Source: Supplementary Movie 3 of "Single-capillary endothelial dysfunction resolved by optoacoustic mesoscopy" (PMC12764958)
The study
The authors image forearm skin with raster-scan optoacoustic mesoscopy (RSOM), without contrast agents, while an upper-arm cuff stops and then releases arterial flow. They use this to assess small-vessel function in smokers, people with cardiovascular disease and controls.

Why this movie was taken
It belongs to the 3D imaging of one healthy volunteer (female, 29) through a 10 min test: 2 min baseline, 5 min cuff inflated, 3 min deflated. Ten 3D scans (4 × 2 mm of skin) were taken at 1 min intervals; the movie has many more frames, so intermediate ones are probably interpolated. The single panel appears to be the cross-sectional maximum projection, skin surface at top, depth downwards: epidermis (with melanin), then upper subpapillary and lower reticular dermis. Illumination is 532 nm. Red is the 10–40 MHz band (larger structures), green 40–120 MHz (smaller structures); yellow is overlap. No clock, cuff label or scale bar is visible in the frames supplied; the exact timing and vertical scale are unsure.

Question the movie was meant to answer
Does the optoacoustic signal from skin vessels change during the cuff test, and if so when and at what depths?

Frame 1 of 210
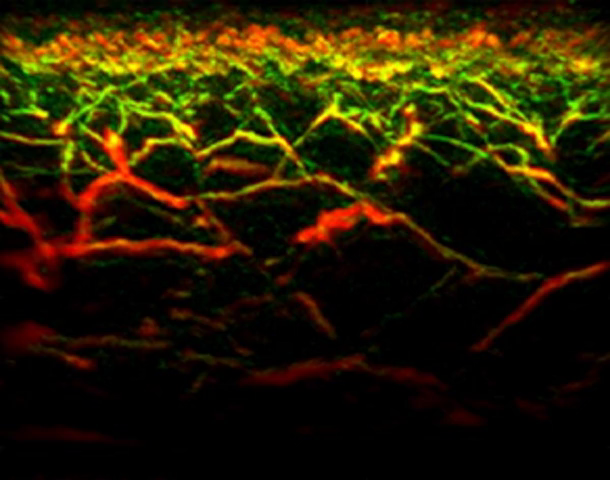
The skin's microcirculation is at rest here, presumably in baseline with the cuff open, and its vessels hold blood from just under the epidermis into the deep dermis. Haemoglobin in red cells absorbs the 532 nm pulses and emits ultrasound. Because oxy- and deoxyhaemoglobin absorb almost equally near this wavelength, the signal mainly reports how much blood each vessel holds, not its oxygenation or flow.

Melanin in the epidermis probably gives most of the continuous superficial band, with capillary loops perhaps contributing at its lower edge. Below it, fine vessels that are strong in the high-frequency band branch and arch through the upper dermis, as expected of the subpapillary plexus. They appear to connect with thicker, low-frequency-dominated trunks in the reticular dermis, although the projection can make separate vessels seem joined. The deepest vessels look faint partly because light is lost with depth.

Normally arterioles feed the capillaries, venules drain them, and arteriolar smooth muscle sets the filling; the image cannot tell arterioles from venules. The cuff will stop inflow, which should lower small-vessel filling, while ischaemic tissue accumulates vasodilators. On release, healthy endothelium and smooth muscle should allow reactive hyperaemia, a transient overshoot in blood flow. This frame is the reference for both.

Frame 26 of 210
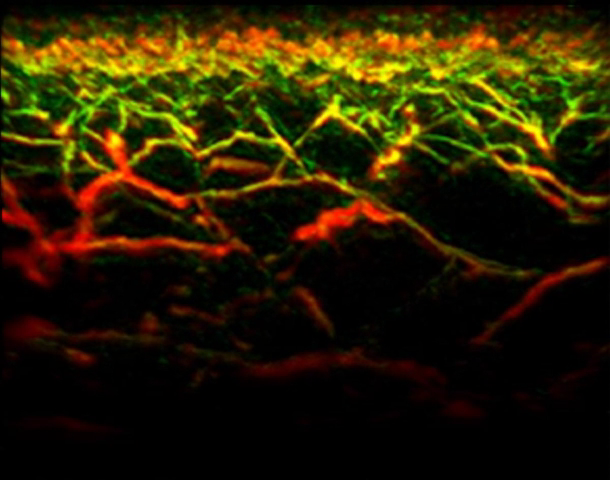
The skin's microcirculation stays in its resting state, with the vessels holding about the same amount of blood as before. The fine subpapillary branches and the thicker reticular trunks keep their courses, junctions and apparent calibres, and no branch empties or newly fills. If the movie spans the test evenly, this is about a minute in, still baseline, so arteriolar tone and venous drainage are probably balanced. Vasomotion, the rhythmic change in arteriolar calibre, commonly takes about ten seconds per cycle and would be missed by scans a minute apart.

The deepest reticular vessels look slightly fainter and lie a little nearer the surface, with the shift growing with depth. A small change in tissue compression, or in the viewing geometry, explains this better than cuff-driven emptying, because the superficial small vessels stay filled. This stability sets the background variation that a true cuff response must exceed, especially in the deep dermis.

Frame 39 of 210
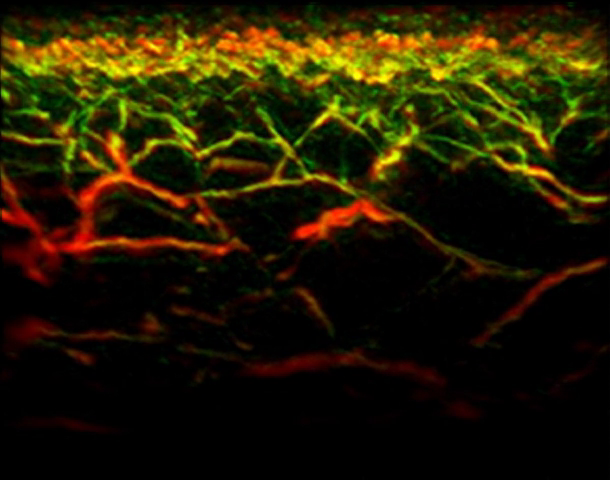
The small vessels of the upper dermis are losing blood, probably the first sign of the cuff. From about a third of the way through the interval, fine subpapillary branches dim steadily, and by its end the upper dermis has lost about a quarter of its signal in both bands. The upright vessel rising from the reticular trunk narrows and weakens, but no branch disappears. The epidermal band, probably mostly melanin, fades by only about 3%, so a general loss of light is unlikely. The thicker reticular trunks and the arch lose less, roughly a tenth to a sixth.

If the movie spans the test evenly, this falls near the end of baseline. The change is a steady blend from the second baseline scan toward the next one, probably the first taken with the cuff closed, so the emptying need not have begun before inflation. A cuff that stops arterial flow normally also closes the arm's veins, so the blood would not leave the forearm. As arteriolar pressure falls, small vessels can narrow by elastic recoil and pass blood into compliant venules and veins, which would fit the better-preserved trunks. The vessels barely shift between these two scans, so displacement is a poor explanation for the loss.

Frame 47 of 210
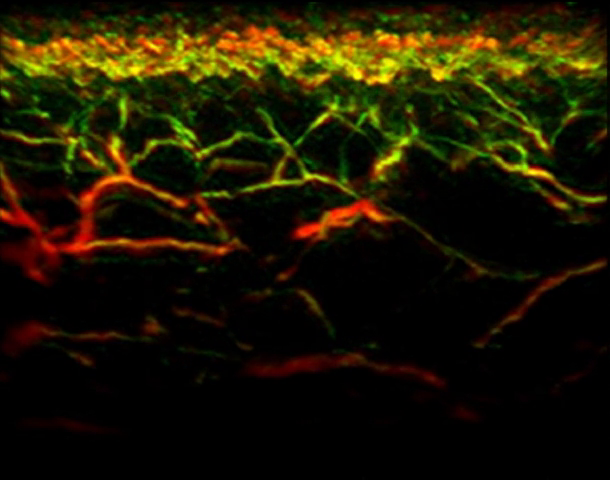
The small vessels keep losing blood while the thicker ones stay filled, which strengthens the case for a cuff response. Fine branches under the epidermis thin and dim steadily, and some of the faintest nearly drop out. The loss is not confined to the upper dermis: the long, slender vessel descending into the reticular dermis fades along its length, and its small side branch almost disappears. The thick oblique trunk at similar depth keeps most of its signal, as do the deepest trunk and the epidermal band. Failing light or a uniform loss of focus would not spare them so selectively, although slight movement could still contribute.

With even spacing, this is just after cuff inflation. Falling arteriolar pressure probably lets small vessels recoil and pass blood into compliant venules; the slender vessel may be a feeding arteriole, but that is a guess. The smooth decline may be interpolation between two scans, so its speed is not the vessels' own.

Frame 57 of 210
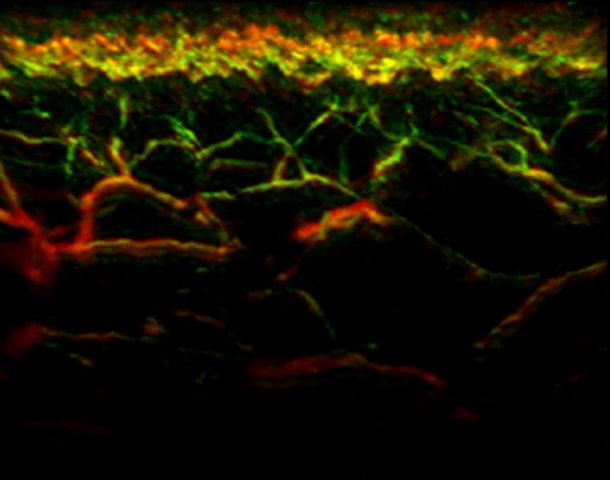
The loss of blood now reaches the thicker vessels too. The arching reticular vessel, the horizontal trunk beneath it and the thick oblique trunk each lose about a fifth to a quarter of their low-frequency signal, while their high-frequency signal changes much less. The fine branches above keep weakening, and a few just under the epidermis nearly drop out. The slender descending vessel is now a broken thread with about half the signal it had at the start of the interval. The epidermal band holds steady, which still argues against a general loss of light.

This weakens my earlier suggestion that these trunks take up the displaced blood. With even spacing, the cuff has been closed for well under a minute, and pressures are probably still equalising along the stopped circulation. Blood could be draining into larger veins below or beside the imaged skin, but that is a guess. The horizontal and deepest trunks also gain faint parallel edges, so blending of slightly displaced scans may exaggerate their dimming.

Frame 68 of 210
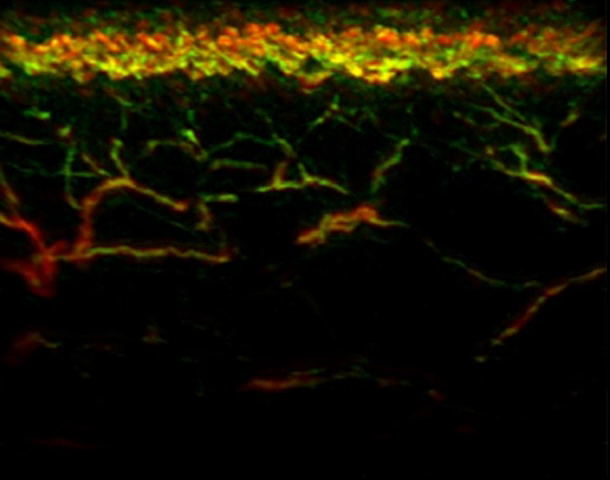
Blood volume is now falling throughout the dermis, and thick vessels narrow as well as fine ones. The arching reticular vessel and horizontal trunk lose much of their low-frequency signal and become slimmer threads, which suggests smaller blood-filled calibres. The oblique trunk thins in step with them, and several deep vessels almost drop out. Fine subpapillary branches fragment while the epidermal band stays strong.

The horizontal trunk's doubled outline resolves into one, slightly deeper line, so much of its apparent gradual fading was blending between displaced scans. It still looks depleted once single, supporting a real loss of blood. The displacement grows with depth, suggesting a change in tissue compression or geometry. A few faint threads become clearer around the arch, so slight repositioning or unmasking also contributes.

With even spacing, the cuff has been closed for about a minute. Low upstream pressure probably lets vessels recoil, while myogenic and metabolic dilation cannot refill them without inflow. Where the displaced blood goes remains unclear.

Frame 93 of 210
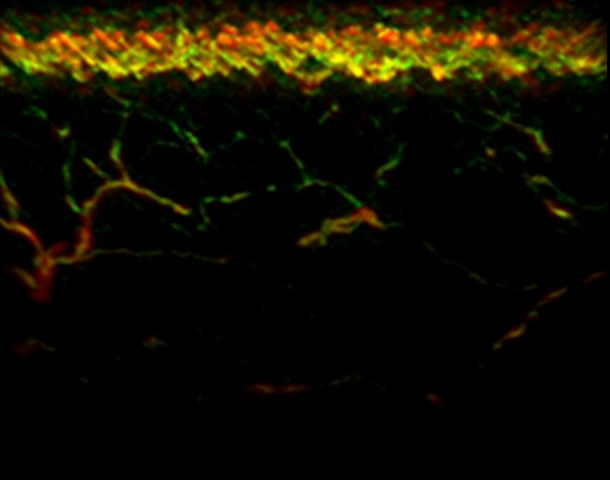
The dermal vessels keep losing blood, and unevenly, with no sign of refilling. Around the central subpapillary branch, a short horizontal vessel and an upright stub vanish and the branch breaks into beads. The horizontal reticular trunk fades to a thread, and the deep slanting vessel splits into segments. Yet the arch and the junction it shares with that trunk stay filled, and the oblique trunk keeps its course while losing low-frequency signal, which suggests a smaller blood-filled calibre. The epidermal band holds steady.

With even spacing, the cuff has been closed for over two minutes. Vessels probably collapse at different pressures, set by wall tone and surrounding tissue, so some empty while connected neighbours hold trapped blood. Dilators should be accumulating, but without inflow they cannot restore filling.

A fine link from the central branch to the oblique trunk becomes clearer, more likely through unmasking or slight displacement than refilling. The smooth fading is probably interpolated, so its rate is uncertain.

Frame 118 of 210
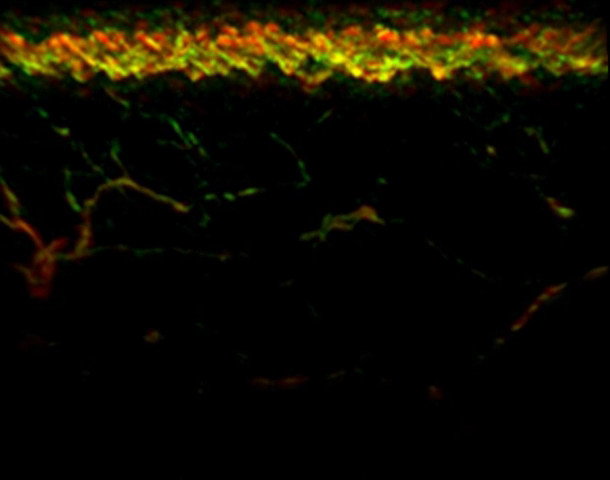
The dermal vessels keep emptying more than halfway through the probable cuff period, and thin connecting segments now drop out while their neighbours keep some blood. The fine link from the central subpapillary branch to the oblique trunk vanishes, and the short slanting vessel above that trunk shrinks to a dot at its lower end. The outlying subpapillary branch beyond the trunk also largely disappears. The oblique trunk, the arch and its upright side branch become thinner and dimmer. The epidermal band fades by about a tenth, so a small part of the dimming may come from light or coupling, but the arch loses nearly half its signal and the thinnest vessels most of theirs.

With inflow stopped, these segments have probably fallen below the pressure needed to hold them open. The central branch's upper limb stays visible and the deep slanting vessel remains partly filled, so the network is not uniformly empty. Neither shows convincing refilling, because deep vessels have shifted slightly toward the surface, again more with depth, and slight repositioning could alter their signal. Any dilators building up still cannot restore blood volume. The gradual fade probably blends successive scans, so when each segment closed is unknown.

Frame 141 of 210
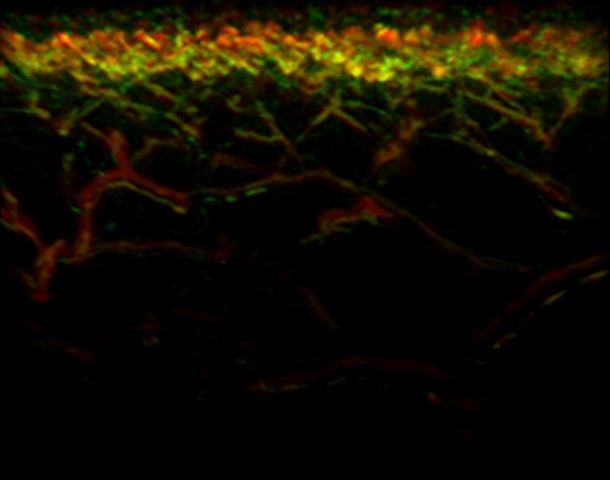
Blood returns throughout the dermis, so inflow has almost certainly resumed as the cuff opened. Until about two-thirds of the way through the interval the vessels kept emptying, and even the central branch's surviving upper limb disappeared. Then a subpapillary network reappears along its full width, the long slender vessel fills again as a continuous line into the reticular dermis, and the arch, central oblique trunk and deepest trunk broaden, with the low-frequency band gaining most.

Returning arterial pressure probably reopens collapsed segments, and arterioles dilated by ischaemic metabolites and myogenic relaxation offer little resistance. Refilling of lost segments supports earlier emptying rather than misalignment alone.

With even spacing this slightly precedes the nominal release, but blending with the first post-release scan explains that. Old, thin outlines persist beside broader ones lying nearer the surface, so the scans are displaced and mixed. The speed, the order by depth and any overshoot above baseline cannot yet be judged.

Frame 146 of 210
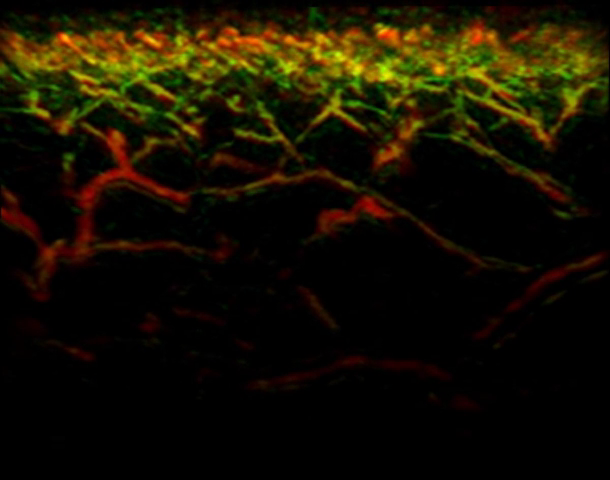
The dermal network keeps refilling at every depth, but it is still only partly restored. The subpapillary branches strengthen along their whole lengths in both bands, and the slender descending vessel stays continuous into the reticular dermis. The arch, central oblique trunk and deepest trunk gain almost only low-frequency signal. Compared with the resting frame, the upper dermis shows roughly half to two-thirds of its signal and the arch's low-frequency signal is below half. The upper epidermal band barely changes, so brighter illumination is unlikely; fine high-frequency signal strengthens just beneath it, where subpapillary vessels and perhaps capillary loops are refilling.

The thin outlines left from the cuffed state fade, while the arch and deep trunks remain broad, so their larger blood-filled calibre was not just doubled edges. Arterial pressure is probably distending vessels through dilated arterioles, with venules refilling downstream.

All depths brighten together along fixed courses, with no filling front. That fits a growing share of the post-release scan in the blend, so the half-filled look is itself partly blending, and neither refilling order nor speed can be inferred. Overshoot remains unproven.

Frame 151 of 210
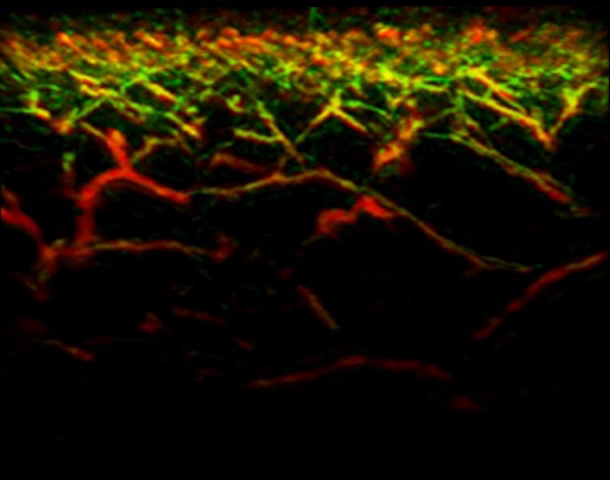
The dermal vessels are still gaining blood, and by similar proportions at most depths. Subpapillary branches gain about half in both bands and now stand out as continuous lines, while the arch, slender descending vessel and oblique trunk gain about 40 to 50% and the deepest trunk about 30%, mainly in the low-frequency band. The upper epidermal band barely changes.

Restored pressure probably holds these vessels open while their arterioles stay dilated. In other studies, skin reactive hyperaemia depends mainly on sensory nerves and endothelium-derived hyperpolarising factors and largely not on nitric oxide (PMC10363287); this movie cannot separate them.

The thin cuffed-state outlines have almost gone, so the image is close to a single scan, but that scan probably straddled the release. In the overhead view of the same test, roughly the first third of the scanned width is still empty, and vessels beyond a narrow boundary are filled. Such a boundary fits blood returning while the scan was under way. If strips were scanned in sequence, blood returned over about a tenth of the scan, roughly five seconds for a 45 to 60 s scan; a similar instrument takes about 45 s (PMC11624498). Photoacoustic imaging of a finger gave about 11 s for reperfusion (PMC8259315).

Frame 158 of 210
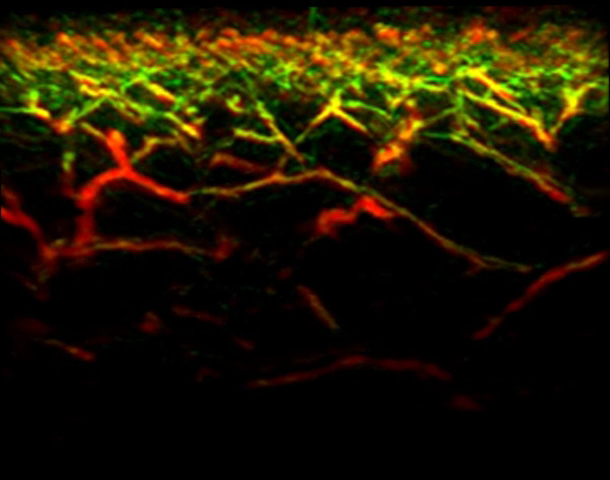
The dermal vessels are still gaining signal; there is no plateau yet. The subpapillary branches, the arch, the slender descending vessel and the oblique trunk each rise by roughly a quarter to a third, while the upper epidermal band changes by only about 2%, so brighter light is unlikely. Only the deepest trunk stays nearly level. Most vessels brighten along unchanged courses, but a loop beside the outlying oblique branch begins to show faintly.

With even spacing, this is about half a minute after release. Restored arterial pressure and still-dilated arterioles are probably distending the reopened vessels, with venous outflow not yet matching inflow. Rising blood volume does not mean rising flow, which can already be falling in reactive hyperaemia as dilator metabolites wash out and arteriolar tone returns.

The image passes through one scan early in the interval and then blends toward the next, so part of the rise is the later, fuller scan fading in. The earlier scan probably caught a strip of skin before blood returned to it, which would explain vessels that are still missing or faint here. A brief peak between scans would be missed.

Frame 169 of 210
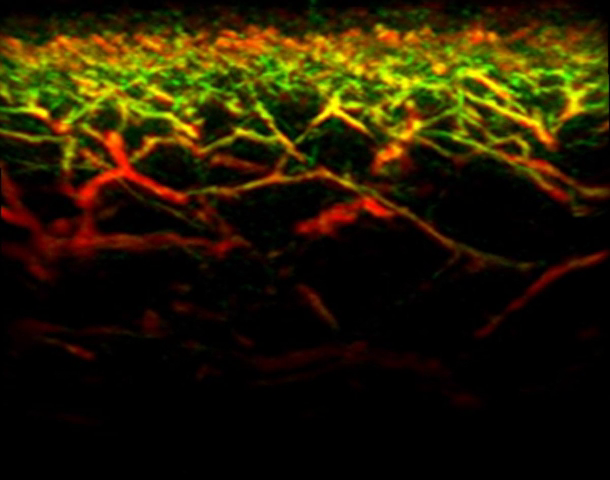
The skin's microcirculation looks fuller about a minute after the probable release, partly because this scan shows skin that the previous one caught before blood returned. A thin thread slants beneath the arch, horizontal branches emerge beside it, a link extends from the central subpapillary branch, and a looped vessel appears beside the outlying oblique branch. Almost all of these vessels were present at rest, so they are restored rather than newly recruited. In the overhead view of the same test, a whole strip that was empty in the previous scan fills here, so sequential scanning probably explains their late appearance better than slow arteriolar or venous opening.

Vessels that were already full gain too: the arch and the slender descending vessel rise by nearly a fifth, and the fine subpapillary vessels by about a quarter. The upper epidermal band brightens by about a tenth, so better light or coupling may add a part, but probably not all. Continued arteriolar dilation and venous filling could supply the rest.

The deepest trunk splits into two faint outlines, the newer one nearer the surface, so its dimming and the horizontal trunk's broadening are partly scan blending.

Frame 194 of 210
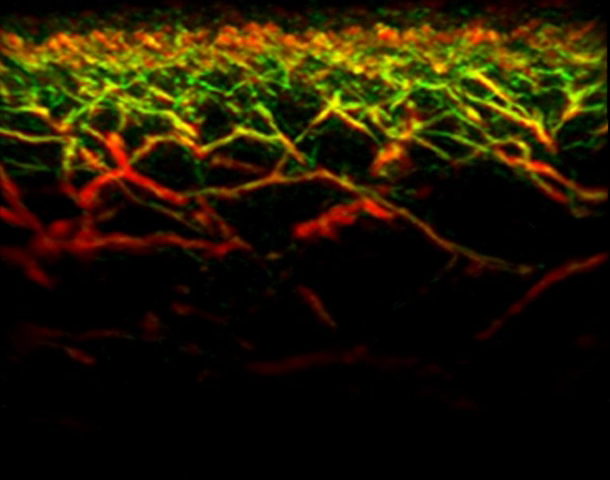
The small vessels of the upper dermis pass a peak of filling and then lose part of it, while the thicker reticular vessels largely hold their blood about two minutes after the probable release. The upper-dermal signal is highest about a quarter of the way through the interval, roughly 40% above its resting level in the low-frequency band and 20% above in the high-frequency band. It then falls by about a quarter and a fifth, and the subepidermal mesh opens up, with darker gaps between fine branches. The arch loses about a tenth, and the oblique trunk and slender descending vessel only a few per cent. The epidermal band holds steady from the peak onward, so failing light is unlikely.

This is the pattern expected of a fading reactive hyperaemia, with arteriolar tone probably recovering as dilator metabolites wash out, so that small vessels empty first while compliant venules keep their blood. It rests on two scans of one person, blended in between, so the timing of the peak is not resolved.

The thin thread beneath the arch and its neighbouring branches persist and sharpen, and the horizontal and deepest trunks each resolve into a cleaner line, confirming that their doubled outlines came from displaced scans.

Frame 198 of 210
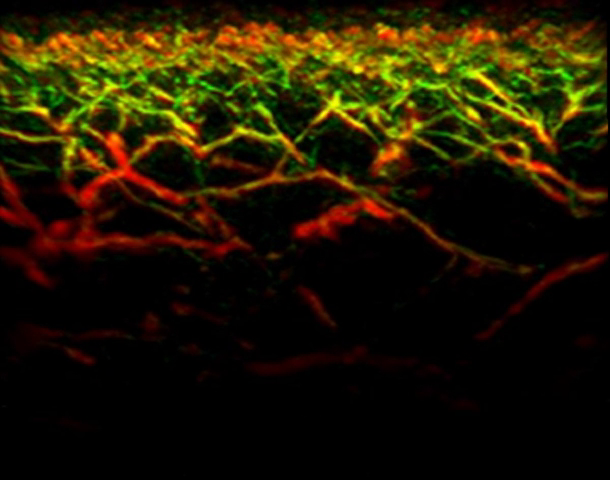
The dermal vessels end the movie still refilled, with little visible change in this interval. The upper dermis fades by another 3% or so and then stays fixed; the arch, slender descending vessel, oblique trunk and deepest trunk keep the same signal and apparent calibre, and the fine vessels beneath the arch and around the outlying oblique branch stay filled.

With even spacing, this interval covers only about ten seconds, nearly two and a half minutes after release. The movie has reached its last scan and is holding it, so the stillness cannot show that filling is truly steady, nor whether flow is falling. Compared with rest at matched depths, the upper dermis is back within about 5% of its starting signal. The upper reticular dermis has about four-fifths of its low-frequency signal and three-fifths of its high-frequency signal, and the deepest vessels stay well below their starting signal. The network emptied under the cuff is therefore refilled, but no lasting excess of blood is visible. The deep shortfall could be real, or blood in the vessels above could be absorbing light before it reaches them.

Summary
Arterial pressure and arteriolar tone normally keep the skin's small vessels distended with blood, and haemoglobin absorption makes that blood visible. The movie blends ten scans, about 21 frames apart; all times assume even spacing. At rest, the subpapillary plexus and reticular trunks stayed filled (frames 1–26, 0 to about 1.2 min). Fine vessels emptied first (frames 39–47, about 1.8–2.2 min), and thicker trunks followed (frames 57–68, about 2.7–3.2 min). By frame 118 (about 5.6 min) much of the network was undetectable, although the arch and a few trunks held blood. Low upstream pressure probably let vessels recoil or collapse, and ischaemic dilators could not refill them without inflow.

Blood reappeared at all depths by frame 141 (about 6.7 min). Upper-dermal filling peaked near frame 175 (about 8.3 min) and was back near baseline by frame 198 (about 9.4 min), as expected of a fading hyperaemia. Flow was not measured.

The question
Yes, the signal changes at every depth. By the first cuff scan (near frame 52) the upper dermis kept about a third of its resting signal, the upper reticular dermis about three-quarters; by the last (near frame 132) about 3% and 10–20%. The epidermal band stayed within about 5% until late in the cuff period, then dipped by about a fifth, far too little to explain these losses. Depth and vessel size are not separated, and events within a minute are mostly hidden.

After release the upper dermis exceeded rest by about 40% (low-frequency) and 20% (high-frequency), against about 2% between the baseline scans. The deepest vessels never regained their resting signal. These are display values from one person. The paper's single-line recording, with its own clock (subject not stated in the file), likewise shows vessel density falling fast, then slowly, and rising above baseline within about two minutes of release.

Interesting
Blood volume kept falling although a closed cuff should trap blood in the forearm. Deep vessels lay farther below the epidermis during occlusion, the opposite of squeezing by the probe. Blood may have moved into larger veins, but that is a guess; imaging deeper veins by ultrasound would test it.

Vessels closed unevenly: the slender descending vessel faded early, while the arch stayed filled at frame 118. Wall tone, closing pressure or vessel type could explain this. Stepwise cuff pressures with multiwavelength imaging would test it.

The first post-release scan was probably caught mid-event. In the overhead view, its first third is still empty and the rest filled, so vessels that seemed to recover late had probably been scanned before blood returned. Reversing the scan direction would test this. The boundary suggests refilling within several seconds.

The superficial dermis overshot while the deepest trunk dimmed to well below baseline. Extra blood above may have absorbed its light, or it may hold less blood. A longer, more penetrating wavelength would tell them apart.

